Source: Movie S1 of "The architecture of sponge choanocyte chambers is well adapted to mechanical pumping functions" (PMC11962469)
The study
The authors combine direct imaging of chambers in living freshwater sponges (Ephydatia muelleri, grown from gemmules collected from a river in Japan) with computer models of many beating flagella, to ask how chamber shape relates to pumping. A chamber is a roughly spherical group of choanocytes, each with a microvillar collar and one flagellum pointing towards the centre. Water enters by small pores (prosopyles) and leaves by one large opening (apopyle).

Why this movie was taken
It is the direct observation of one chamber in optical section; the paper also cites it when discussing fine structures on the flagella. Single greyscale panel, apparently transmitted light, with no fluorescent marker or treatment mentioned. The paper images chambers at bottom, middle and top focal planes; the first and last frames here look like different planes, but the order and timing of focus changes are not stated. Playback is slowed to 0.25 times; the recording rate is not given here and no clock is printed. About half of the 800 frames are duplicates. Scale bar 20 µm.

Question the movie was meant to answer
What do the chamber and its flagella look like at different depths in a living sponge, how do the flagella move, and is any extra structure visible on them?

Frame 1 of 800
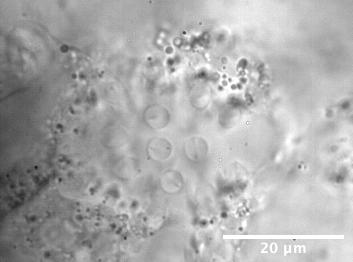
A choanocyte chamber is the pumping unit of this living freshwater sponge. Each choanocyte beats one flagellum inside a collar of actin-supported microvilli. From other work, the beating draws water in through the prosopyles and across the collars, which strain out bacteria-sized food, and the combined flow leaves through the apopyle into the excurrent canals. Because all the flagella point into a shared, nearly closed space, chamber shape could affect how their separate efforts add up to a flow. This movie supplies the anatomy for that idea: collars and flagella at different depths, how the flagella move, and whether they carry extra structure such as a vane.

Here the focal plane cuts through one wall of the chamber, probably near its top or bottom, because several choanocytes are viewed along their axes: their collars appear as thin rings about 4 µm across, separated by gaps. Their thin outlines and the short line inside some of them fit a collar around a flagellum better than a nucleus. Round, refractile inclusions fill neighbouring cells, probably food vacuoles or reserves left from the gemmule. The intact, evenly rounded collars suggest healthy choanocytes, but a single frame cannot show whether the flagella are beating or water is flowing.

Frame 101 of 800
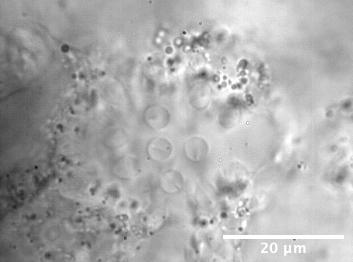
The choanocytes are beating their flagella while their collars hold still, as expected if the microvilli form a stable filter around a moving motor. Focus is steady and the rings keep their place and diameter, but inside each clear one the flagellum's mark repeats a cycle with great regularity: in the uppermost ring a dark spot runs from one side, through a line across nearly the whole width, to the other side, about every 5.3 frames. The right-hand collar of the middle pair repeats every 5.2 frames, the lowest every 4.4 and the left-hand middle one about every 4. Each cell therefore runs at its own frequency, and neighbours are not locked together. Asynchronous beating is also reported in chambers of another freshwater sponge, Spongilla lacustris (PMC7755389). The recording rate is unknown and the sampling is only two to three views per beat, so these periods cannot be turned into hertz and could be aliased, but differences between cells are real.

Neighbouring collars also keep their lines in clearly different directions, which suggests that each flagellum has its own beat orientation. The line lies along the direction of the swing, as a bent flagellum seen end-on would.

Beside the collars, inclusions in one granule-rich cell rearrange by up to about 0.9 µm, probably through intracellular transport or slow cell movement.

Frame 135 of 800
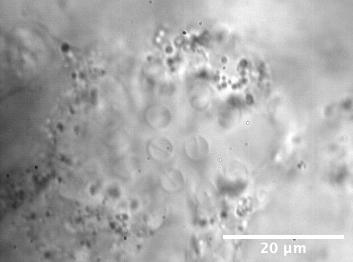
The flagella beat back and forth along a fixed line, each choanocyte with its own beat plane. In the uppermost clear collar the spot swings from one side, across nearly the full width, to the other; in the right-hand collar of the middle pair it swings between opposite ends of a steeper axis; and in the lowest collar along a diagonal. Each mark moves along its own length and hardly at all sideways, which is how a flagellum bending in a plane looks from its tip. A broad vane lying across the beat plane should instead sweep as a bar at right angles to the motion, and no such bar is seen, though a thin or transparent one could escape notice. The cycle continues at the same cell-specific pace as before, so it is a true periodic beat.

The dark spot in the left-hand collar of the middle pair takes no part in the cycle. It is probably dust in the optics, while that collar's own flagellum shows as a slanting line beneath it.

At the very end, inclusions in separate cells blur together, marking the start of a refocus rather than a cell response. The collars keep the same diameter, as a roughly cylindrical collar would.

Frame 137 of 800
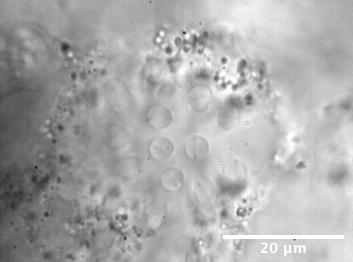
The chamber's curved wall is being sampled at a new depth, and more of its choanocytes now show their collars. The granules in cells all around the chamber change contrast together within a frame or two, so this is a further refocus, not a cell response. The central four collars stay round and about 4 µm wide, while a collar above and to their right sharpens into a full ring and paler, more oval outlines emerge below and to the right. Oval sections fit collars tilted relative to the view, as expected if choanocytes around a dome aim inward. The plane has therefore probably moved from the wall toward the chamber's interior.

The lines in the central collars also shift, including a short streak now near the edge of the lowest one, but beating and refocusing cannot be separated here.

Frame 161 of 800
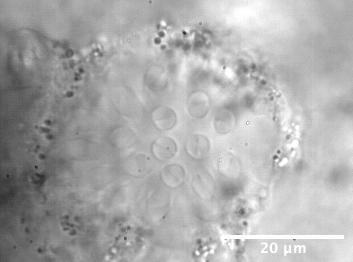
The focal plane is moving deeper, toward the chamber's interior, and the choanocytes reveal how they are arranged on its curved wall. The shift is fast at first and dies away by about frame 161. As it proceeds, collars from opposite sides of the group draw together by roughly 0.5 to 1 µm: the upper ones shift downward or rightward, the lowest shifts upward and the lower-right one leftward. Inward-tilted tubes would converge this way, without the cells moving. The granule-bearing cells meanwhile come into focus farther outward, now outlining a section roughly 40 µm wide, as expected nearer the equator. The collar on the right sharpens from a vague patch into a clear oval.

The flagella keep moving inside the collars. The right middle collar's line stays close to vertical, while its upper neighbours' lines are flatter, the same separate orientations as in the outer section. Lines that span nearly the full width are a stage of the beat, lying along the direction of swing, so they do not by themselves argue for a vane.

The dark spot stays put as its collar slides past, confirming that it lies outside the cell.

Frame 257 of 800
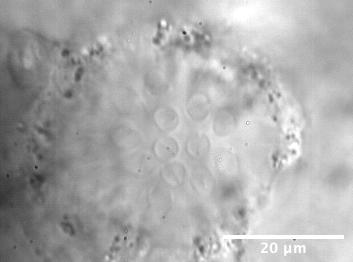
The choanocytes keep beating, and each flagellum still holds both its own orientation and its own pace. In the right collar of the middle pair, the line stays near vertical; the collar above it repeatedly shows a line tilted only slightly from horizontal, and the lowest collar a steeper diagonal. The upper-left and right middle flagella again repeat about every 5.2 frames, the lowest every 4.4 and the left middle every 4, as they did in the outer section. A beat that keeps its period and plane at a second depth is what one oscillating flagellum passing through both sections should give, with the plane probably set by how the flagellum is anchored in its cell. The difference in pace persists too, so neighbours do not fall into step. Similar cyclic changes run along the paler radial streaks around the group, so many other choanocytes are beating as well. No separate vane can be made out.

The section holds steady from about 171 to 255, then the next refocus begins at 257, when collars and granule-bearing cells blur together. The collars end only about 0.3 µm or less closer to the group's centre, continuing the convergence of inward-tilted tubes. The fading rims may mean the plane is nearing the collar tips, but defocus alone could explain them, so this is not evidence of collar retraction.

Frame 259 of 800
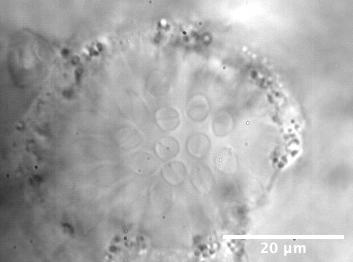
The chamber is again being cut at a new depth, and the rims of its collars are sharp and intact at nearly the same diameter. The fading at frame 257 was therefore defocus, not the plane reaching the collar tips. Granule-bearing cells all around the wall sharpen within these two frames, far too fast and too widespread for a cell response. They now trace a more continuous boundary, as expected if the plane has moved further toward the equator.

The oval collar on the left resolves, and the central collars have shifted slightly, by about 0.2 to 0.3 µm, toward one another. Faint, elongated outlines fan out to the left and below. These are probably outer choanocytes' collars cut obliquely or lengthwise, supporting inward aim around the dome.

The two upper collars now show nearly horizontal lines across most of their width, while the right middle one keeps a faint, near-vertical line. Orientation thus persists across depth, as expected if each flagellum bends in the same plane along its length, though two views cannot show the beat itself.

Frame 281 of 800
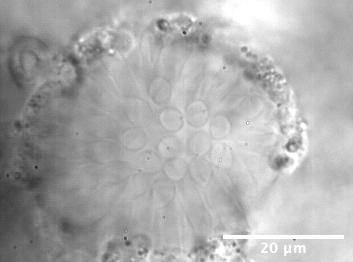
The focal plane keeps moving deeper over about 20 frames, and the choanocytes' radial arrangement becomes plainer. Nearly all the collars slide toward the group's centre by roughly 0.3 to 1.2 µm, the outer ones farthest. This is what more strongly tilted tubes should do, so it supports convergent aim over cell movement. The topmost and left collars resolve into fuller ovals, while fine radial streaks fan inward around much of the wall, probably collars, perhaps with flagella, cut lengthwise. The granule-bearing wall shifts outward only slightly, mainly at the upper left, which suggests the section is nearing the chamber's widest level.

The two middle collars end fainter while the upper neighbours keep clear rims. This selective fading makes an approach to their tips more plausible than general defocus, but does not establish it.

The upper-right collar's line stays close to horizontal, with small changes in tilt, and the right middle one's stays near vertical until it fades. This again fits flagella with fixed beat planes, without settling the vane question.

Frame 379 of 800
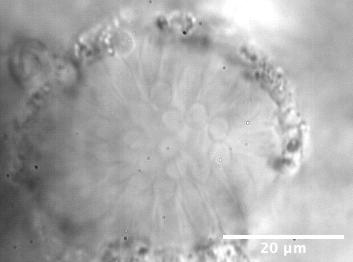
The focal plane has reached a level where the chamber's side-wall choanocytes lie nearly in the section, so their inward aim is now seen from the side. Refocusing dies away by about frame 297 and the plane then holds steady to 377. Fine, near-parallel lines extend some 5 µm inward from the right-hand wall, and longer ones converge from above and below. Along many of these radial streaks the contrast changes rhythmically, with periods of about 4 to 5.5 frames like those of the end-on flagella. So they include beating flagella, with collar edges beside them.

The right middle collar has faded by 297, while its upper neighbours keep rims throughout the steady stretch to 377. On a dome, collars nearest the pole should be the first to end as the plane deepens, so this strengthens the case for passing their tips. The upper rims blur only at 379, when the next refocus begins; collar retraction is not needed to explain it.

In the upper-right collar the flagellum keeps its near-horizontal line and its period of just over 5 frames, the same plane and pace as at shallower depths. No vane can be distinguished on the side-on flagella. The granule-bearing wall barely expands, which fits a section near the equator.

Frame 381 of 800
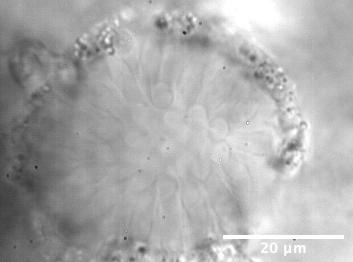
The section has stepped to another depth, and choanocytes above and below the chamber's centre now show their collars partly lengthwise. Above, one collar sharpens into a rounded inner end about 3.5 µm wide, with two fine side lines leading back toward the wall. Below, a similar rounded end joins lines running outward. This U-shape, close to the width of the end-on rings, is what an inward-pointing tube gives when cut obliquely. It links the rings to the radial streaks, strengthening the view that many streaks are collar sides rather than flagella alone.

Granules in cells around the wall change contrast together within two frames, with almost no change in wall position, so this is refocusing near the equator.

The lower and left-central rings weaken further, fitting passage toward or beyond their tips. Two upper-right collars still have visible rims, so their blur at frame 379 was mainly defocus, not the end of those collars. Two views cannot separate flagellar beating from the refocus.

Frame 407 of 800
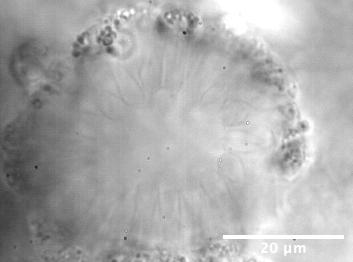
The section has moved past the collars on the chamber's dome and into the shared space that the flagella discharge into. The remaining upper-right rings weaken at frames 385 to 390 and are largely gone by 394, leaving a nearly featureless centre about 12 µm across. Collars lying along the section remain visible around it, so loss of focus alone does not explain the disappearance. This makes passage beyond the collar tips the likely reading, with no need for retraction.

Side-wall choanocytes send their collar edges inward over roughly 6 µm, more nearly parallel to the section than before. Some curved single lines at the upper left may be flagella, but they are too faint to follow a wave along or to show a vane. The wall barely widens while its granules change contrast, again fitting the equator.

Beside a granule-rich cell at the upper left, a 5 µm sphere with a central spot sharpens, probably a nucleus with its nucleolus, though an end-on collar is possible.

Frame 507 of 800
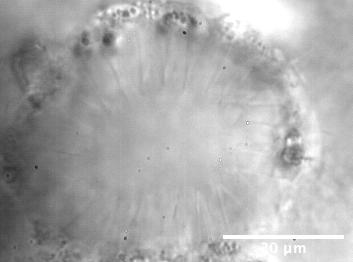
The flagella keep beating around the chamber's central space while the collars hold still, and their bending waves can now be followed side-on. The last refocus dies away by about frame 417 and the plane is then steady to 499. Over that stretch, most of the radial lines around the wall change cyclically, about every 4 to 5 frames. On each, the cycle arrives progressively later, or by sampling alias earlier, from the wall inward, so a bend travels along the flagellum rather than the whole shaft swinging at once. One wave is roughly 5 to 7 µm long, so about one to two waves fit on the visible 6 to 10 µm. Propagation from base to tip, as in choanocytes generally, fits the simplest reading of the sampling. Travelling bends are what let a flagellum push water steadily along its axis in spite of viscosity. Neighbours differ in frequency, and no vane is evident. A rounded collar outline about 4 µm wide on the right stays in place.

By frame 507 the plane has begun another step. Granules change all around the wall, and its upper and right edges lie slightly farther out, so the earlier section was not quite at the chamber's widest level. Choanocytes along the upper wall show straighter lines roughly 3.5 µm apart, probably collar sides cut lengthwise.

The upper-left sphere shows no beating line inside before it leaves focus, which favours a nucleus over an end-on collar.

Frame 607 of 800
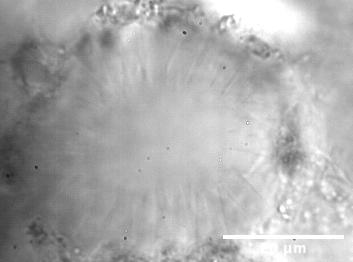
The chamber is now cut where choanocytes along both its upper and lower walls lie nearly lengthwise, so their inward aim shows as two facing combs around a clear central space. A single refocus that began just before this interval dies away by about frame 541, and the plane is then steady. The granule-bearing wall scarcely widens while cells around it change contrast together, again fitting a section near the equator.

During the steady stretch the flagella in both combs beat regularly, each with its own period of about 4 to 5 frames. Bends travel along them one way, with a wavelength of roughly 5 to 7 µm, as at the previous depth. Beating is confined to the combs: the clear centre shows none, so in this section the flagella reach inward from the wall but leave the middle of the chamber empty. Along the upper wall many lines lie only 1 to 2 µm apart, closer than one collar width, so some are flagella between collar sides. A slanting pair at the upper right shows both: its bright core stays put, as a collar side should, while the strips beside it flicker at the beat. No vane can be resolved.

Outside the lower-right wall, vesicle-filled cells and fine strands come into focus, probably surrounding tissue or an adjacent chamber. No apopyle is clearly identifiable.

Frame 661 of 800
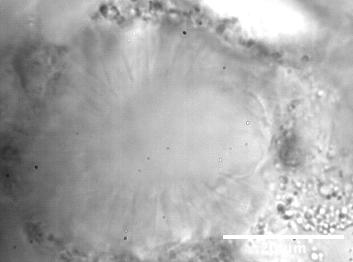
The section probably now reaches the chamber's exit side: by about frame 631 a smooth, curved edge has begun to appear along the right wall. It then stays put to frame 661, bounding a collar-free bay about 14 µm high that is continuous with the central space. The short inward lines seen there at frame 607 are gone, while combs of collars persist above and below. A stable rim without collars fits the apopyle, which in other demosponges such as Tethya is ringed by specialised apopylar cells (PMC4237394). An obliquely cut sheet of lining cells is an alternative, and no flow is visible to show that water leaves here.

The plane holds steady to about 621, then moves deeper, quickly at first and settling by about 661. Refocusing therefore exposes this edge; it is not an opening forming. Outside it, a mass of vesicles roughly 1 µm across sharpens, probably storage or digestive inclusions in mesohyl cells.

Upper-left streaks again vary in angle and strength, but from 623 onward beating and refocusing are mixed, and no vane is resolved.

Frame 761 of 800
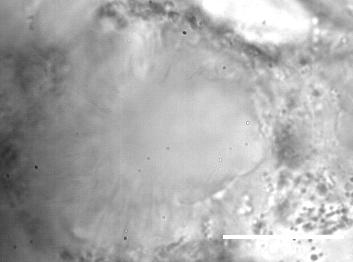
The sponge's exit-side anatomy becomes clearer as the section steps deeper between frames 747 and 761. A thin, continuous edge now runs about 16 µm along the chamber's lower right, where choanocytes showed a comb of collars, so the collar-free bay has widened with depth. This suggests a thin sheet of lining cells, probably around the apopyle or along the excurrent canal it opens into. I would soften the note at frame 661: an unbroken edge is not itself an opening, and no gap identifies the apopyle directly.

The mesohyl vesicles reverse contrast together in that step, marking refocus rather than cell remodelling. Before it, from 661 to 745, focus and wall held steady, and most vesicles shifted by no more than about 0.2 µm. Choanocytes in the upper and lower combs went on beating regularly, with periods of about 4 to 5 frames and bends travelling along the clearest flagella with a wavelength of about 5 to 7 µm. The beating reached the lower-right collars beside the bay, whereas the bay's smooth right-hand edge showed no such rhythm, as expected of a lining without motile flagella. At 761, short dark lines beside the upper central space are probably flagella, but no vane is resolved.

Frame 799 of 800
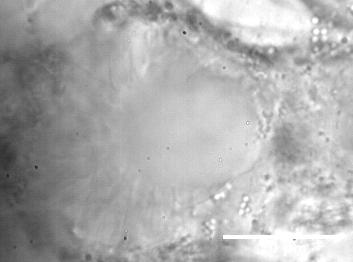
The chamber's exit-side boundary is now cut through thin lining tissue, as the section shifts deeper from frame 761 to about 785 and then holds nearly steady. Along the right wall, two granular strands resolve into a V about 6 µm long, narrowing at the collar-free bay. This is probably a wedge of cell or mesohyl between the chamber and a neighbouring space, perhaps the margin of an apopyle, though no opening is resolved. The lower-right edge persists but fades, while a bright patch on it separates into round inclusions about 1 µm across. Inclusions elsewhere change over the same frames and the vesicle-rich cell blurs, so this is refocusing rather than secretion or remodelling.

Once the plane settles, the wall stays put while faint streaks in the upper and lower combs still vary, weakly supporting continued flagellar beating; this last stretch is too short and faint to time it. The dark lines seen at 761 are largely lost by the end. The movie as a whole leaves a picture of inward-pointing collars holding still around flagella that beat in their own planes and at their own pace. A vane and the outflow remain unseen.

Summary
The choanocytes form a pump lining a nearly closed space. In other sponges, flagellar beating draws water across microvillar collars, which filter food, and out through the apopyle. Here the focus moves deeper through one living chamber in six similar steps, beginning near frames 135, 257, 379, 501, 623 and 747, each settling over about 30 to 40 frames; times are frame numbers because the recording rate is unknown. Frames 1 to 135 cut dome collars end-on as rings about 4 µm wide, with flagella swinging inside them. From 137 to 379 more collars appear and draw together, as inward-tilted tubes would. By about 394 the dome collars are largely gone, probably because the plane has passed their tips, leaving a clear central space. Side-wall collars lie lengthwise around it through about 621. From about 631 to 799 a collar-free bay bounded by thin lining appears, probably on the exit side. The large changes come from refocusing. Between steps the collars stay still while flagella beat rhythmically around the chamber, each at its own steady frequency.

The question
The movie answers this largely. Arrangement with depth is clear: separate rings near the wall (frames 1, 161), converging collars (379) and lengthwise collars around an open centre (507, 607). Flagellar motion is clear too. End-on, each flagellum swings along a fixed line inside its collar, as a planar beat would. The cycle repeats about every 4 to 5.3 frames, and the cells followed through successive sections keep their own period. Neighbours differ, so they are not synchronised. Side-on, bends travel one way along the flagella with a wavelength of roughly 5 to 7 µm; base to tip is the simplest reading. Hertz cannot be given, and with only two to three views per beat aliasing cannot be excluded. No extra structure is visible: full-width lines inside collars lie along the swing, as a flagellum would, and no bar across the swing is seen. Vanes are reported on other sponge flagella (PMC7755389), while the authors say they did not see them in this species (PMC12184493); this contrast could miss a thin one. Flow is not visible.

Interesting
1. Neighbouring choanocytes keep different beat planes and different frequencies (frames 1 to 377), so each flagellum seems to run on its own rather than being entrained by its neighbours, as reported in Spongilla (PMC7755389). Each plane may be set by its basal body. A model of calcareous sponge chambers found that pumping hardly depends on phase or plane (PMC7755389), so there may be little to gain from synchrony. I am confident of the differences, not of their cause. Faster end-on imaging and basal-foot labelling would test this.

2. The collars stay separated by gaps of about 2 µm near the wall but come closer toward the centre (1, 161, 377). Open gaps could let water bypass the filter; a gasket joining collar tips, described in many sponges (PMC7755389), could block them. The gaps are clear, their permeability unknown. Bead tracking and electron microscopy would test it.

3. The chamber has a collar-free sector bounded by a thin edge (631 to 799), and from 661 to 745 its right-hand edge shows no beat rhythm while collars beside the bay beat. Specialised lining cells there might limit backflow near the apopyle. I am fairly sure that collars are absent in these sections, much less sure of the cells' identity. Membrane-labelled three-dimensional imaging with flow tracers would locate the opening.

